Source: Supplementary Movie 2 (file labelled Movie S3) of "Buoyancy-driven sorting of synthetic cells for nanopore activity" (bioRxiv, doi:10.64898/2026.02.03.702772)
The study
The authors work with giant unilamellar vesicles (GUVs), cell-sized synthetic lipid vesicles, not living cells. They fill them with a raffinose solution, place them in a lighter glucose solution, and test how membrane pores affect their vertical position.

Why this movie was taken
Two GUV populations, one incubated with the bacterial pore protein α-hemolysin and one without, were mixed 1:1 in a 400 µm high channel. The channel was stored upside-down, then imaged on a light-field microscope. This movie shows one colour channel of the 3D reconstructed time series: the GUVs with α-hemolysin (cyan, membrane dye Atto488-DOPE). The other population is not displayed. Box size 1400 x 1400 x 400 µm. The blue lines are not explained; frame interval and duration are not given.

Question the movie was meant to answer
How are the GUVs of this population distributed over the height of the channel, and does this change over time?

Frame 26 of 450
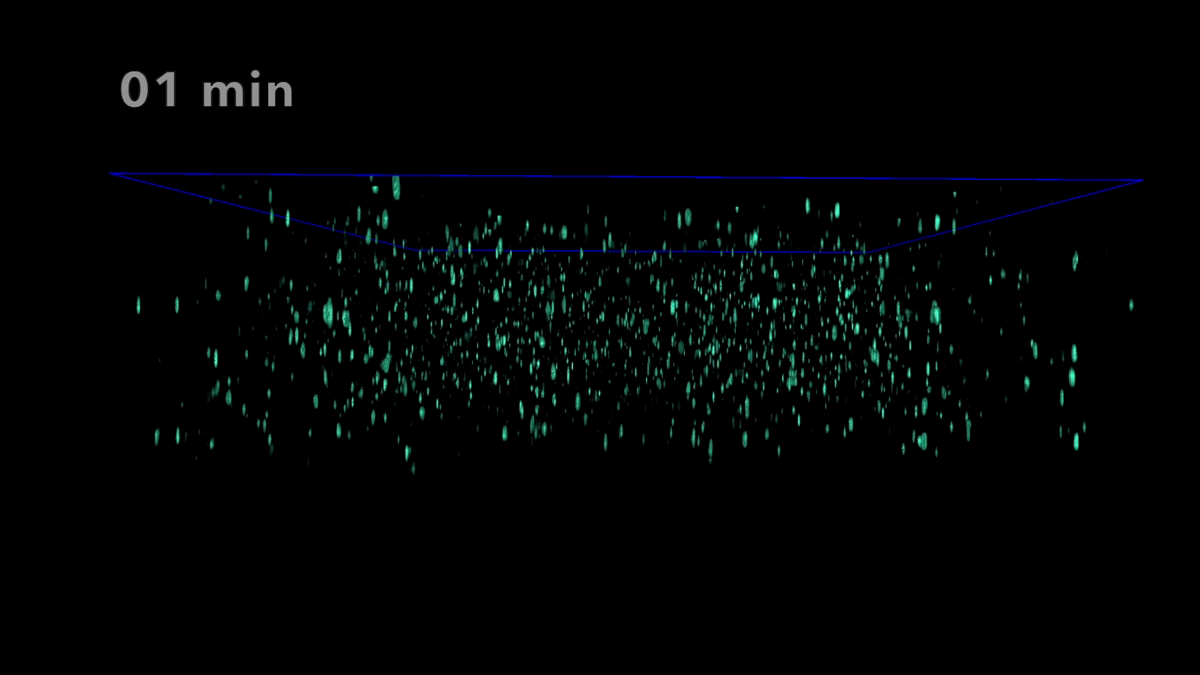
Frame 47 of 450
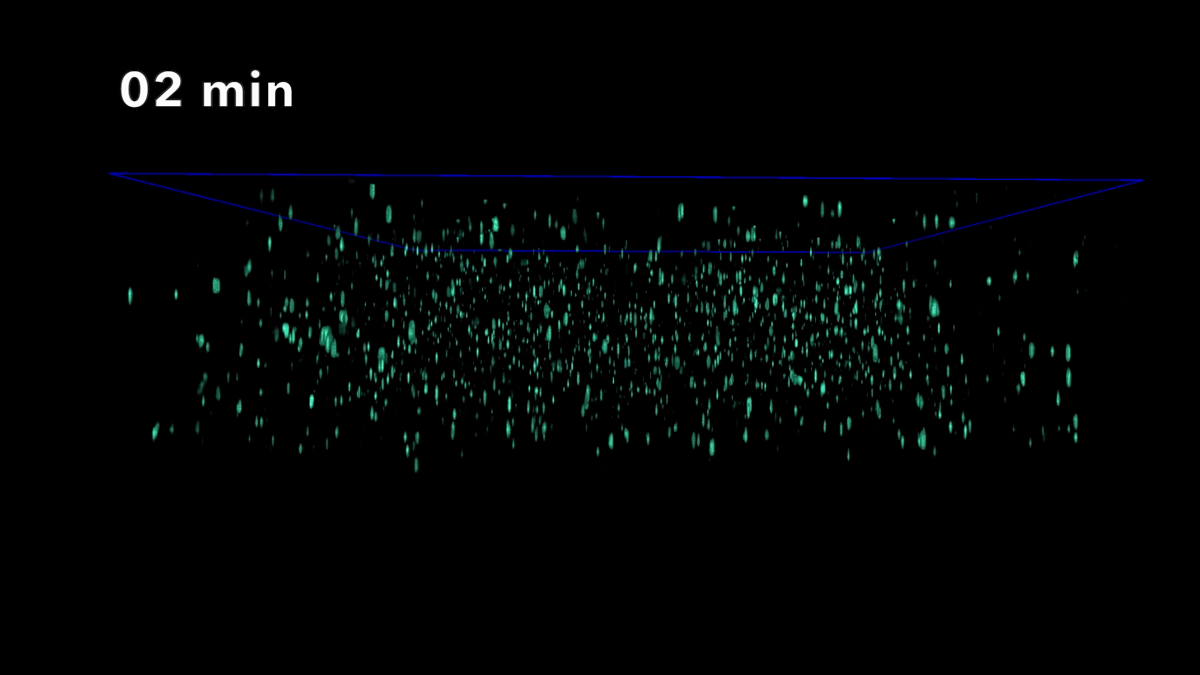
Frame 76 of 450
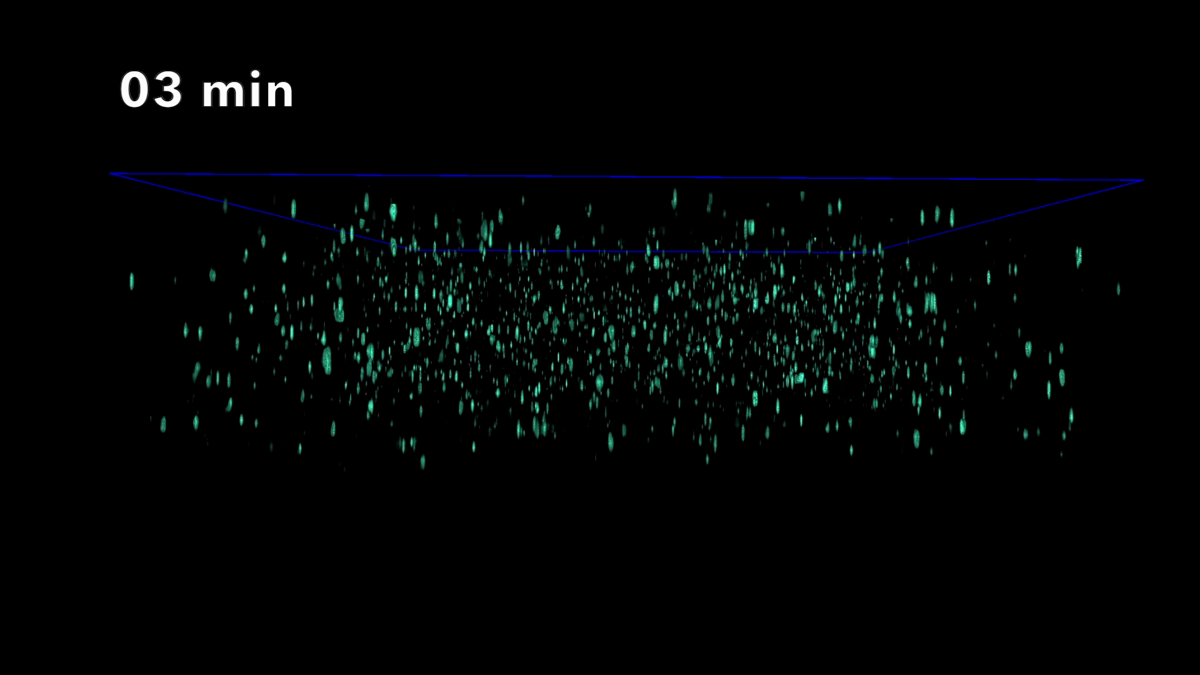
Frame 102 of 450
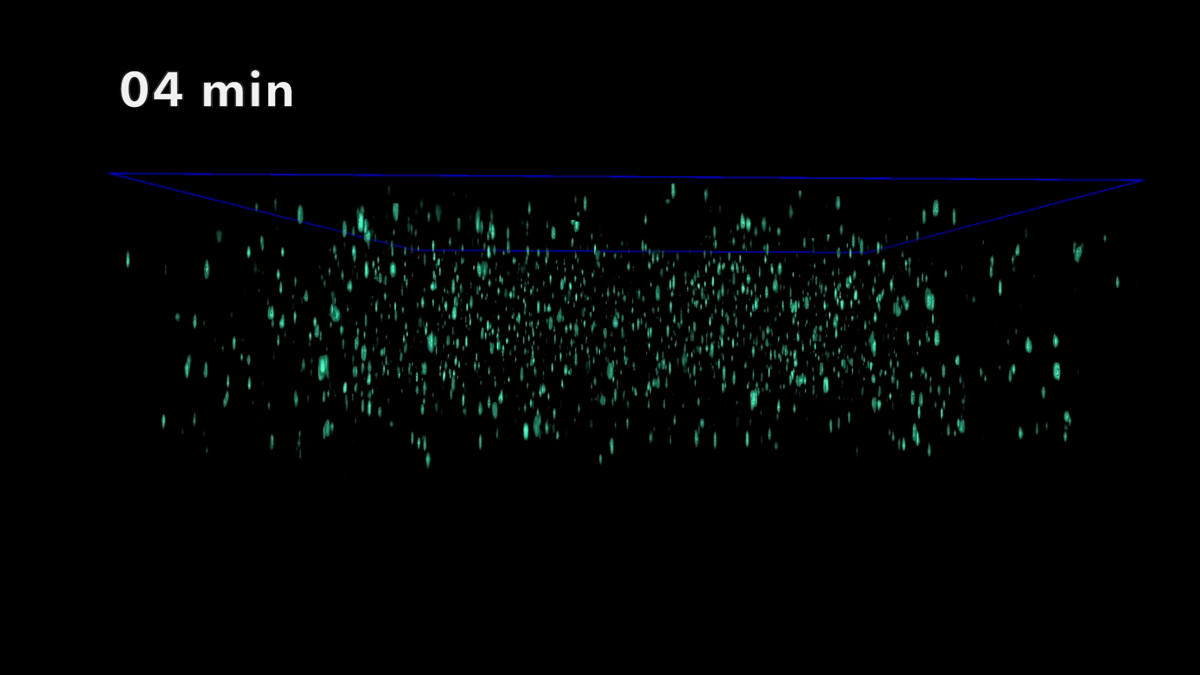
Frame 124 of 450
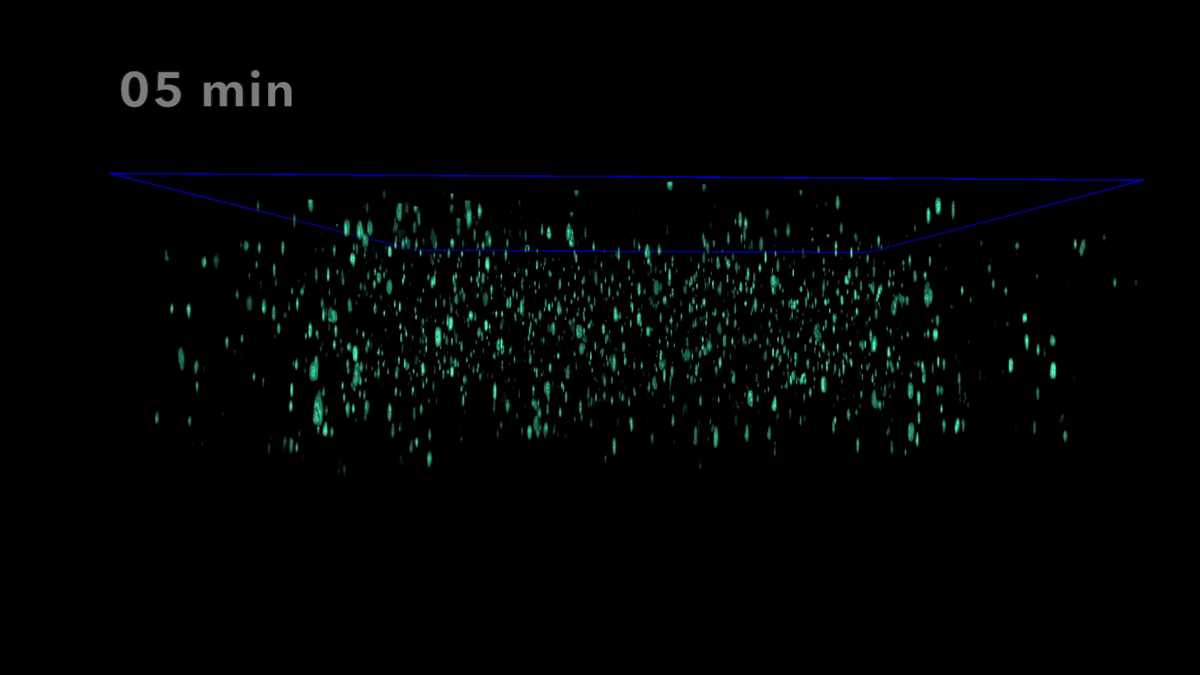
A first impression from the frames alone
A single vesicle sinks at near-constant speed, brakes within tens of seconds and comes to rest above the floor. Seen in frames: the large vesicle falls almost linearly from frame 13 to about 76, drops to about a quarter of that speed by frames 77-102, creeps until roughly frame 250, then stays level to the end. Its neighbour holds its height throughout. Inference: this could be raffinose-glucose exchange finishing in one vesicle, which would make height a single-vesicle permeability assay. The curve is informative: exchange through a fixed number of pores should slow the fall smoothly and roughly exponentially. A linear fall followed by a kink would instead suggest late pore opening, a change of flow layer, or a step in outside density. Why exchange should finish only now, after prior incubation with the protein, is unexplained.

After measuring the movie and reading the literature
One vesicle sinks, then brakes above the floor
One large pore-treated lipid vesicle really does sink, slow sharply and hover above the floor, but heavier pore-free vesicles fall through the same image column and land as it slows, and the movie cannot tell whether their flow or a change inside the vesicle made it brake.

The vesicles sink because they hold dense raffinose in lighter glucose; pores let sugars exchange and should make them float. The first reader saw one large pore-treated vesicle (V) sink, brake and hover, and suggested that exchange had just finished.

Seen: the motion is real, for 1 vesicle in 1 recording. Over 180 distinct volumes, about 5 s apart, V sinks at 2-3.6 px per volume until about frame 77, then at 0.5, and stops by about frame 300. It hovers, drifting sideways with its neighbours at the end, above places where other vesicles stop. The curve does not require a kink: an exponential with slow drift fits as well. V enters the reconstructed volume only at frame 5, as a fragment, so its earlier history is unknown.

The single-channel movie hides a confounder. In the composite and pore-free channels, large orange vesicles fall through the same image column and land between about frames 58 and 90, bracketing V's fall and braking. A crude flow sum over their paths tracks V's speed at r 0.82-0.85, best at zero time shift.

My own test then weakened this reading. Of 52 other tracks in the region, none follows that model at r 0.8 or more, and 20 of 24 small cyan tracks run against it. A straight line in time already reaches 0.76 and a smooth step 0.79 for V, so the match says little beyond coincidence in time. The small vesicles rose while the volley fell and became still from about frame 95, as return flow would do. If V shares their depth, it sank against that flow, which favours something particular to V. If it lay close to the fallers in depth, it could have been dragged. The projection cannot decide.

Exchange is not shown either. There is no dye readout for V, a two-minute time constant fits badly with prior incubation unless pores opened late, and an orange pore-free vesicle also slows and levels off beside V's resting place in the image. Another cyan vesicle sinks past that level.

The preprint plots static heights (Figs 3, 5, S5, S6) and, for DNA pores, dye influx before floating. Its settling model treats vesicles independently. I found no single-vesicle descent curve.

Verdict: observation confirmed; cause undetermined. Entrainment and a change inside V are each about 35%, convection 20%. The needed tests, 3D positions in both colours and an influx dye in the same vesicle, cannot be run on these movies.

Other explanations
1. A change inside V, such as raffinose-glucose exchange finishing or pores opening late: about 35%, effectively tied. For: V behaves unlike 51 of 52 neighbours, none of which matches its course; nearby small vesicles were rising until about f95, so V sank relative to its local flow if at the same depth; exponential-like tail; free-floating end. Another cyan vesicle sinks past V's image level. Against: with tau about 2 min, exchange should have finished in the prior incubation, so late opening is needed; no dye or density readout for V; f5 entry hides its history.
2. Bulk convection or a local flow layer: about 20%. For: recirculating pattern; V drifts sideways with neighbours; an orange pore-free vesicle slows from 7.2 to 0.6 px/10 frames and levels off at (305,393), beside V in the image. Against: neighbours do not share V's descent.
3. Resting on other vesicles: about 5%. Against: lateral drift with neighbours.
4. Reconstruction edge effect or identity error: about 5%. For: partial first appearance. Against: continuous track and same object in the composite.

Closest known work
Source preprint 10.64898/2026.02.03.702772 (opened): exchange through pores removes excess density and vesicles float; Fig 4f follows single vesicles by dye. Same principle; no descent or braking curve.
PMC6959392 (opened by keyword): simulations of a heavy ball falling through smaller neutrally buoyant particles; its Fig 7 plots vertical velocities of small particles around the sinking ball (caption and text read, figure not viewed). Same class of flow; rigid particles at high concentration under shear, no membranes.
PMC9780837 (opened by keyword): light-switched permeability and sucrose release in giant vesicles; no match for sediment, density difference, gravity or float.
PMC10883059 (not opened): buoyancy in vesicle adhesion.
Left as new: one height-time curve of a vesicle that brakes, cause unknown.

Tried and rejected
Curve shape as a diagnostic of pore opening: kink and exponential plus drift fit equally (1.31 and 1.32 px).
Entrainment as a general effect in the column: rejected, 0 of 52 neighbours follow it; only a depth-local effect survives.
Floor contact: disfavoured. Frame or camera drift: blue lines static.
A general stopping height: other cyan fallers keep nearly constant speed (7-9 px/10 frames), one until y 400, another past V's level.
Tracking failures: the first neighbour track jumped onto V, replaced by the linked one; fast orange vesicles were lost at the small linking radius, replaced by kymographs and seeded paths. An orange track starting at (347,258) seemed to slow at f60-80 but its speeds are erratic, and an orange one at (416,219) sank steadily throughout.

